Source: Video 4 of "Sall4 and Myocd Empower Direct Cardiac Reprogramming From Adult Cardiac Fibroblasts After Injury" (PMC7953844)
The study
The authors isolate cardiac fibroblasts from the infarcted tissue of adult mice after myocardial infarction (MICFs), transduce them in culture with doxycycline-inducible lentiviral transcription factors, and test which combinations turn them towards a cardiomyocyte-like state.

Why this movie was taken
It belongs to a set examining the behaviour of live cultures after induction. From the file order, the cells are probably MICFs given five factors, GMTMS (Gata4, Mef2c, Tbx5, Myocd and Sall4), about 4 weeks after transduction; the file has no descriptive caption, so the exact cocktail and day are not certain. Single panel, red fluorescence on black. The red is most likely the Myh6-mCherry reporter, in which the mouse Myh6 promoter drives mCherry as a marker of cardiomyocyte identity; cells not expressing it would be dark. Scale bar 100 µm. Frame interval and duration are not stated, and no clock is printed.

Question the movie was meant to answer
Do the cells in these cultures show any spontaneous contractile activity, and if so, where in the field and with what pattern?

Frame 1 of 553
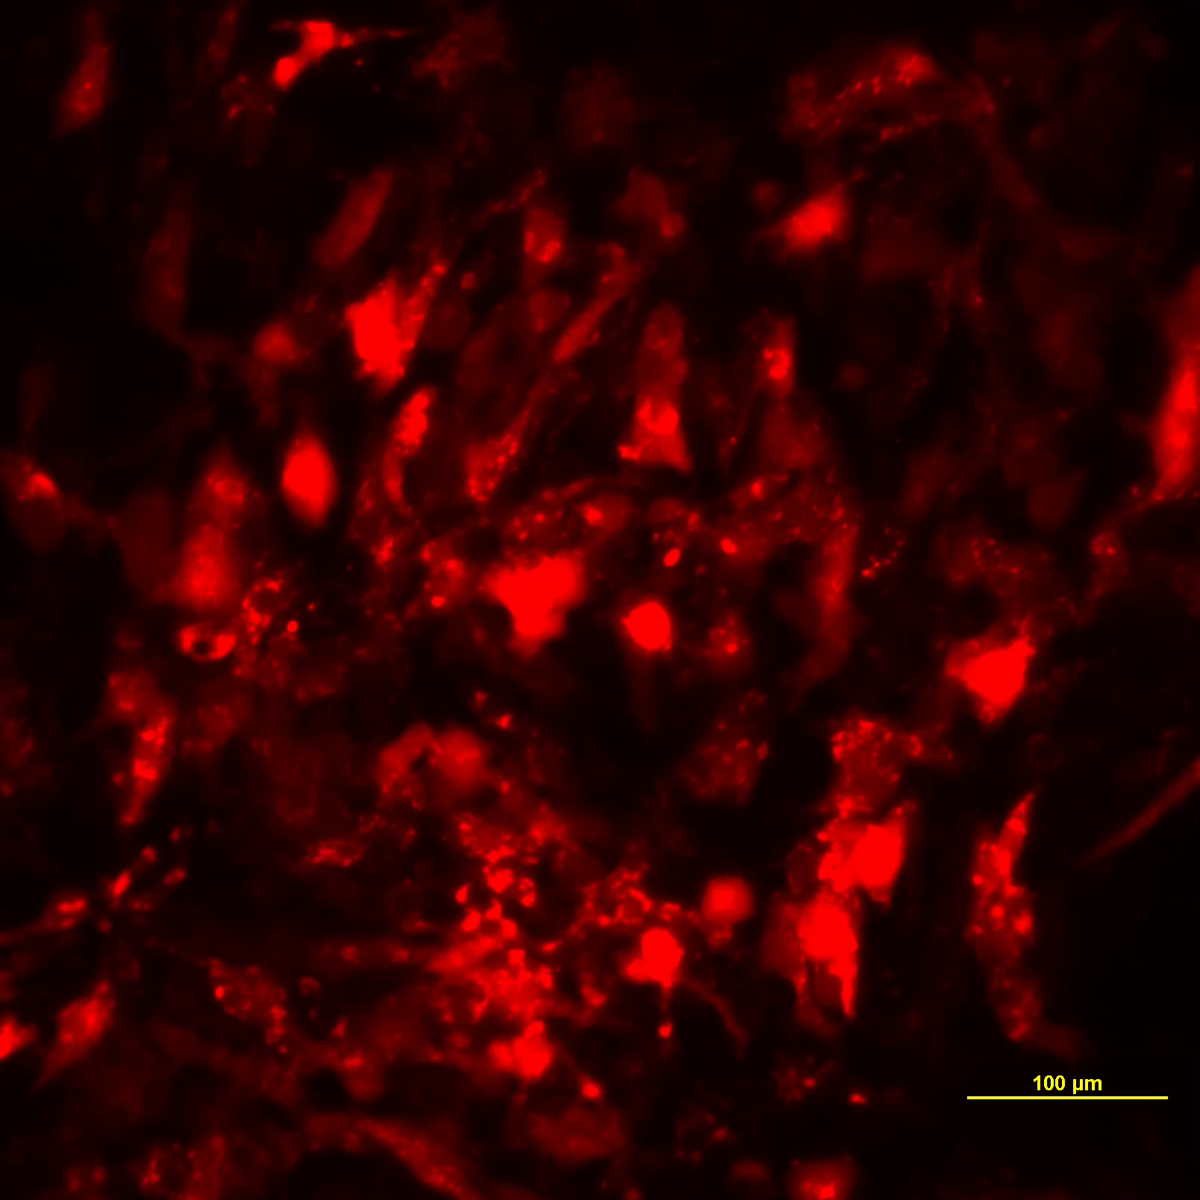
This culture most likely consists of fibroblasts from infarcted mouse heart that are being pushed toward a cardiomyocyte state by Gata4, Mef2c, Tbx5, Myocd and Sall4. If the signal is Myh6-mCherry, it reports that a cell has switched on the promoter of a cardiac myosin heavy-chain gene, but not that the cell can beat. Beating also needs assembled sarcomeres, membrane excitability and calcium cycling through the sarcoplasmic reticulum; in heart muscle, gap junctions then spread each beat between cells. The movie asks whether any cells here have reached that stage, and whether they shorten alone, together, or only tug passive neighbours.

At this moment reprogramming looks widespread but uneven. A few compact or angular cells are saturated with reporter beside many dim, spindle-shaped or spread ones, as expected if factor dose and progress differ from cell to cell. Cells overlap in a dense layer, so force could pass between them through adhesions or matrix. Many carry bright puncta, probably mCherry held in lysosomes, which it resists, or autofluorescent lipofuscin; the rounded bodies and granular clusters may include stressed or dying cells. Sarcomeres cannot be resolved with this diffuse reporter, and one frame cannot show contraction, so rhythmic, reversible displacement will be the test.

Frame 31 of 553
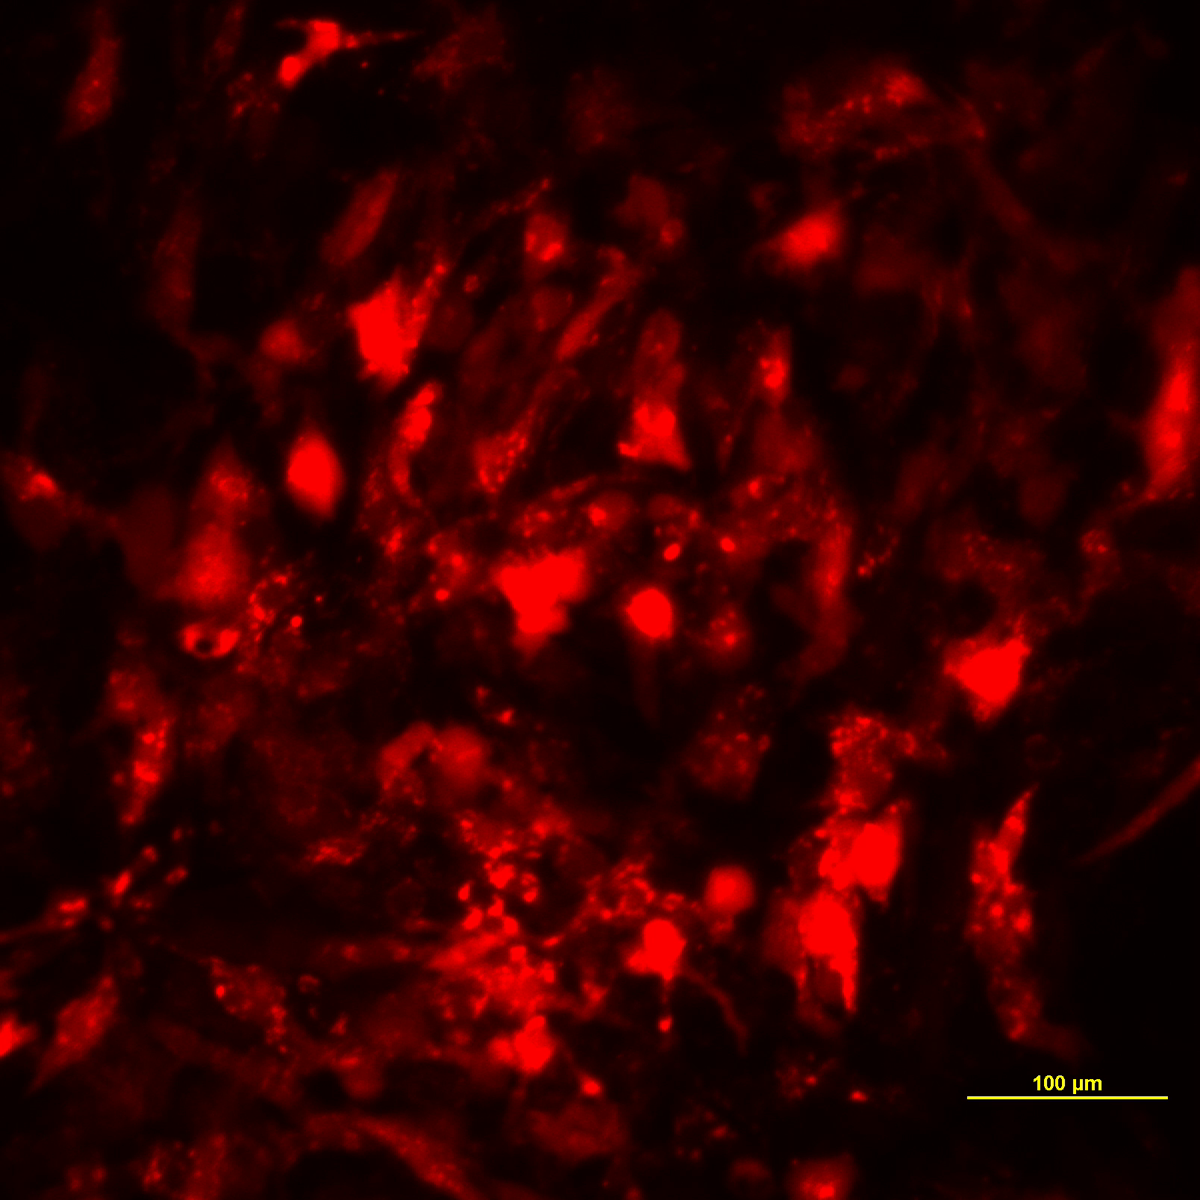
A contraction travels through the layer, the first evidence here that some cells beat. Around frame 11 the upper-left tissue shortens by about 6%: the left oval cell is drawn about 5 µm up and a bright cell at the upper-left edge about 4 µm inward, while the right-hand and lower cells hardly move. By frame 20 the shortening has spread to the upper middle and draws the upper-right bright cell about 6 µm inward. By frame 29 it reaches the upper right and centre, where tissue shortens by about 7-8%: that cell drops about 10 µm, the round central cell has risen about 6 µm and the right-edge cell has come in about 5 µm. Lower-left cells stay still, and the directions converge, so stage drift cannot explain it.

A zone of shortening that moves fits myosin being switched on in one group of cells after another, perhaps by a spreading depolarization and calcium rise, or by stretch passed from cell to cell; neither is measured. Bright cells may be passengers towed through adhesions and matrix. The image refreshes only about every nine frames, so the true speed of each pull is hidden. Slow fibroblast-like traction remains possible until the cells spring back and repeat the move.

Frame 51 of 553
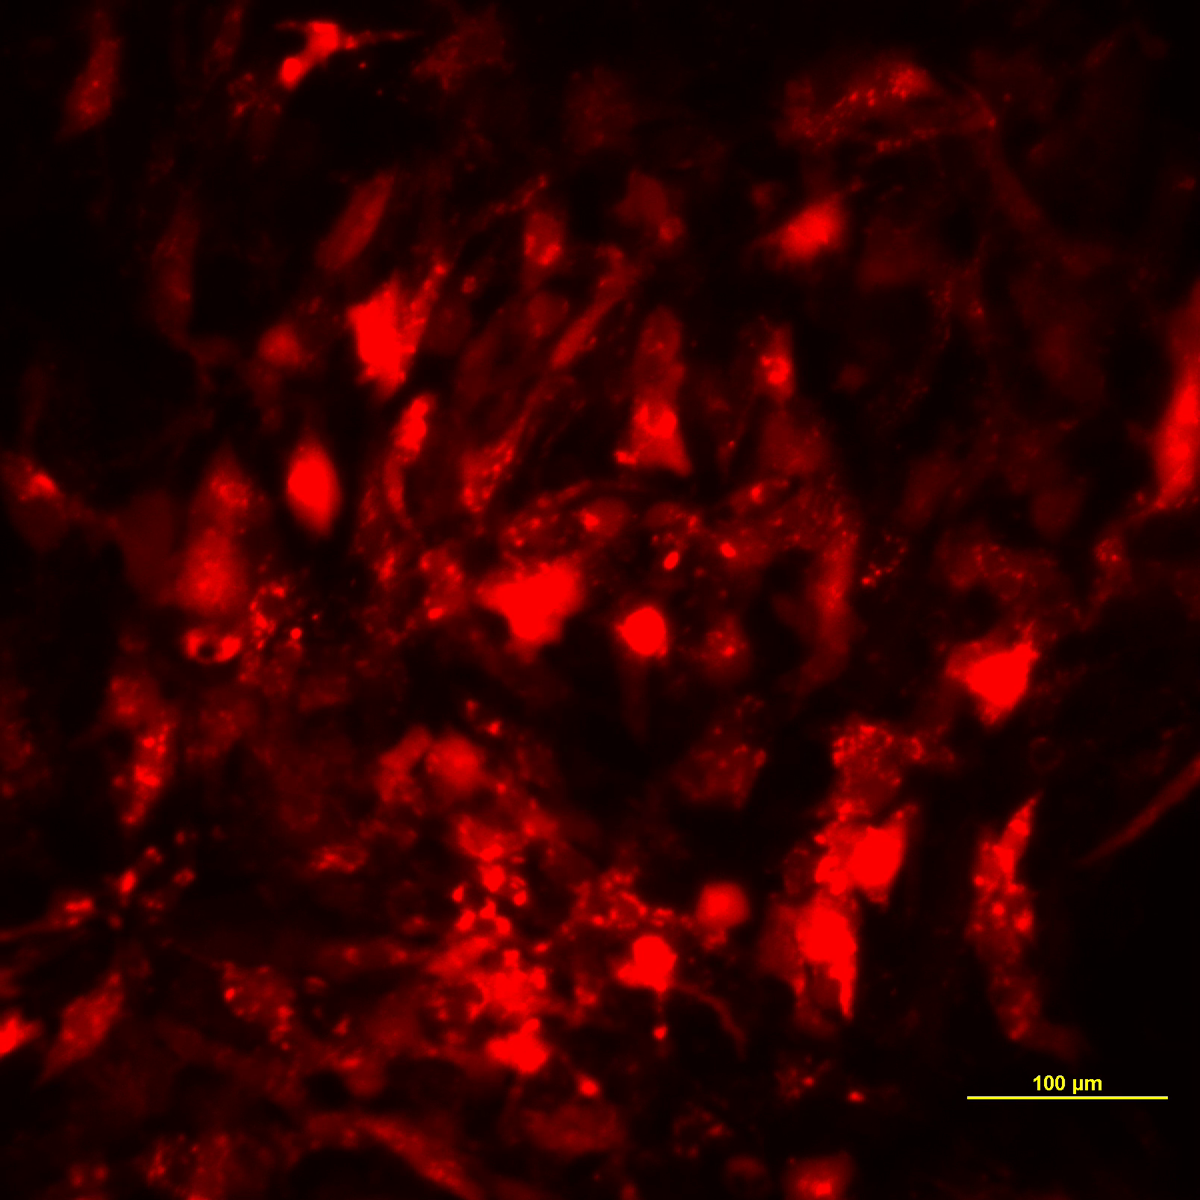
The contraction moves on into the right side and then the lower layer while the upper layer lets go, so this is a travelling beat rather than simple recoil. By frame 38 shortening is strongest in the lower right (about 4%): lower-middle cells are pulled about 3-4 µm right and the right-edge cell drops about 7 µm. By frame 48 the focus lies below and left of the central bright cells, where tissue shortens by about 6%. The lower-middle cells swing about 5-8 µm left and several micrometres down, the left oval cell drops about 5 µm, the round central cell ends about 9 µm lower, and lower-left cells shift about 3 µm toward the focus. The granular cluster blurs at the same moment, probably because the shortening tissue bulges out of focus.

Several of these cells pass beyond their starting positions. Release of the upper pull alone should only return them, so the lower tissue probably contains contractile cells of its own, reached later. Meanwhile the upper-right bright cell regains about 4 µm as myosin there lets go. The ordered sequence suggests coupling between cells, electrical or through stretch, but a repeated cycle is still needed to show rhythm.

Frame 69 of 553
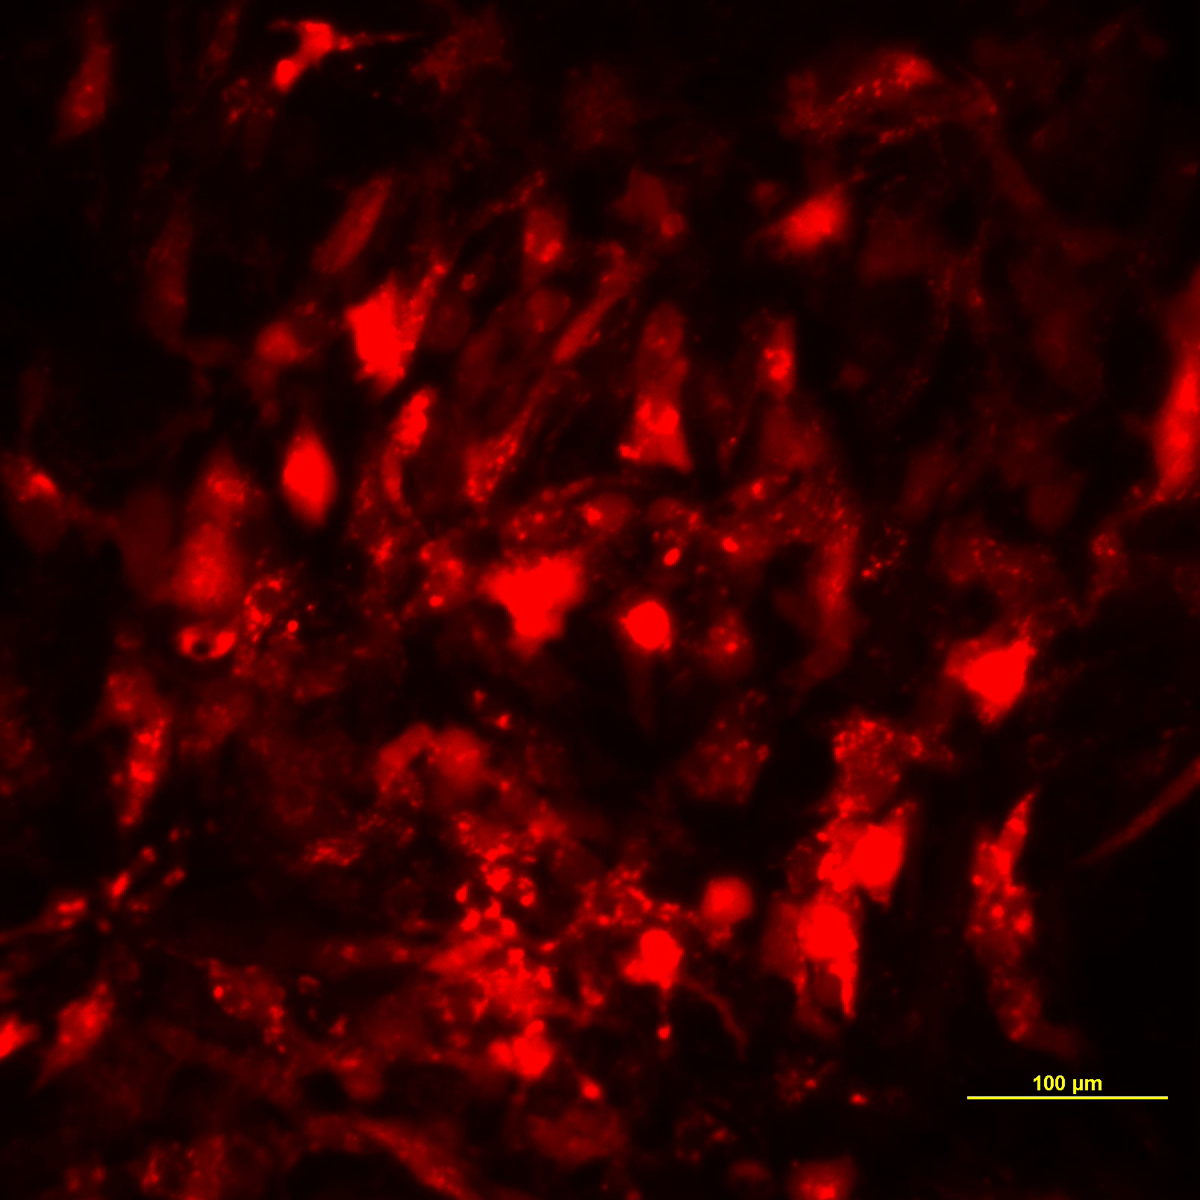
The beat ends and the layer relaxes. The last shortening, about 4%, lies below and left of the large central bright cell around frame 57 and then fades. By frame 66 every tracked cell is back within about 1 µm of its starting position. The left oval cell and the upper-right bright cell each rise about 5 µm, the right-edge cell about 4-5 µm, the lower-middle cells return about 2-3 µm right and up, and the lower-left cells slide back about 3 µm. So complete a return argues against fibroblast crawling and fits calcium reuptake, myosin release and recoil of stretched cells and matrix, although calcium is not measured.

The lower-left cells return first and the centre later, so relaxation follows the beat around the layer rather than happening everywhere at once.

The bright cell in the lower granular cluster changes within a few frames from a blurred mass to a punctate patch. That is far too fast for reporter turnover, so it has probably come back into focus as the layer flattens. Without a second inward pull, rhythm remains unproven.

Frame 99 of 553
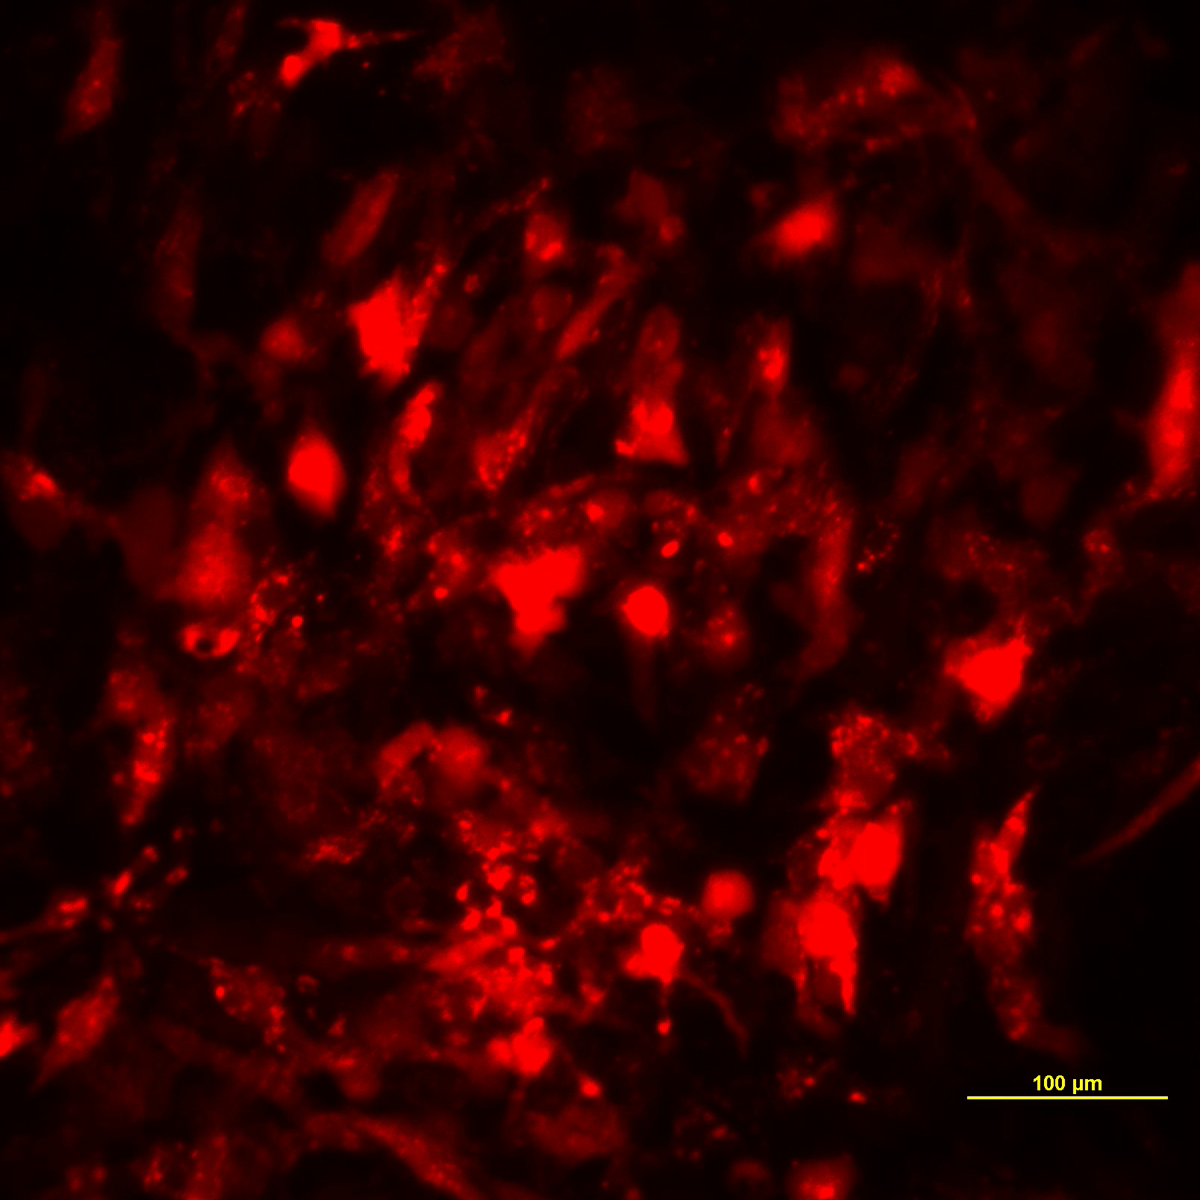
A second contraction begins, starting again in the upper left, so this looks like repeated beating rather than a single tug. Around frame 75 the upper-left tissue shortens by about 3% and the left oval cell lifts 2-3 µm while most other cells rest. By frame 93 the shortening covers the upper middle, upper right and centre (about 5-6%): left-flank cells have moved about 3 µm inward, the upper-right bright cell about 6 µm inward and 5 µm down, and the round central cell about 7 µm up. The still periods before and after this jump are one repeated image each, so they say nothing about how long cells wait or stay contracted.

The upper-left start and the spread to the upper right match the first beat, so activation probably begins near the same place each time, among or beyond dim cells at that margin, and is handed on. Bright cells are probably towed through adhesions and matrix. The granular cluster and far lower-right cells hardly shift because the contraction has not reached them.

A recurring calcium rise driving myosin is the likeliest cause, perhaps from spontaneous depolarization, but neither is measured. Two beats establish recurrence, not yet a regular rhythm.

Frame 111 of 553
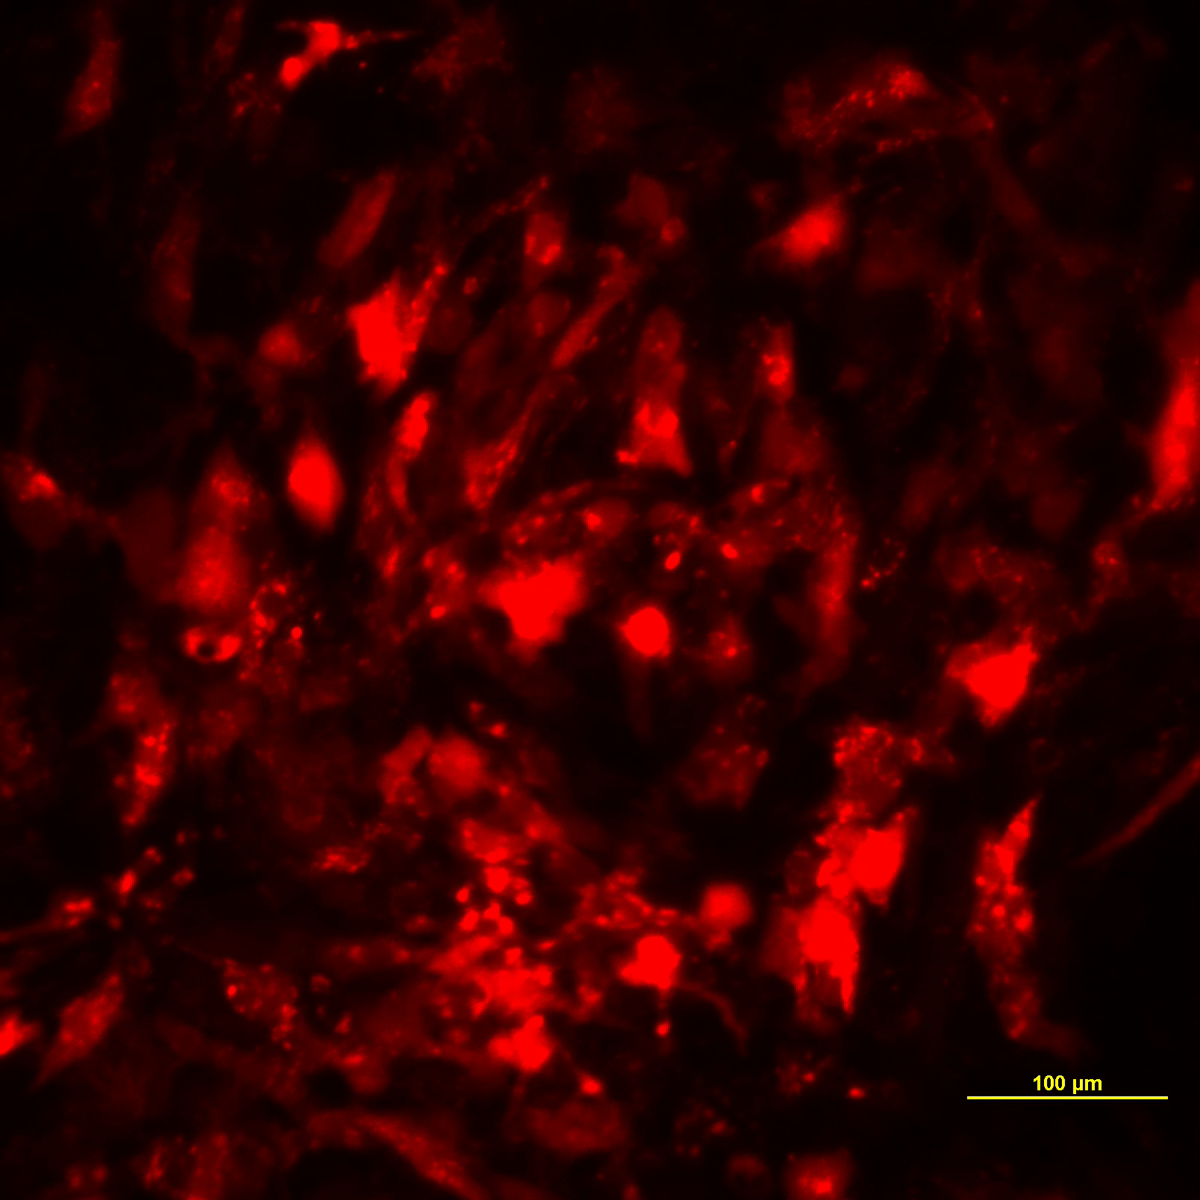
The second beat passes into the right and lower layer while the upper part releases, repeating the first beat's path. By frame 102 the right side and lower right shorten by about 5%: the upper-right bright cell drops a further 5 µm, the right-edge cell moves about 3 µm in and 5 µm down, and the lower-middle cells shift about 3 µm right. By frame 111 the focus has moved to the tissue left of the lower-middle cells, where shortening reaches about 6%. Those cells swing about 5 µm left and 6 µm down, the round central cell ends about 10 µm below its frame 99 position, and the lower-left cells move about 2 µm toward the focus.

The round cell and lower-middle cells end 2-3 µm beyond their resting positions, as they did in the first beat. That argues for active shortening of the lower tissue rather than release alone. The same order in two beats suggests a fixed path of activation, set by which cells can contract and how they are connected. Slow electrical spread or stretch relayed from cell to cell could each produce it. The upper-right cell moves back out about 2 µm as its own region relaxes.

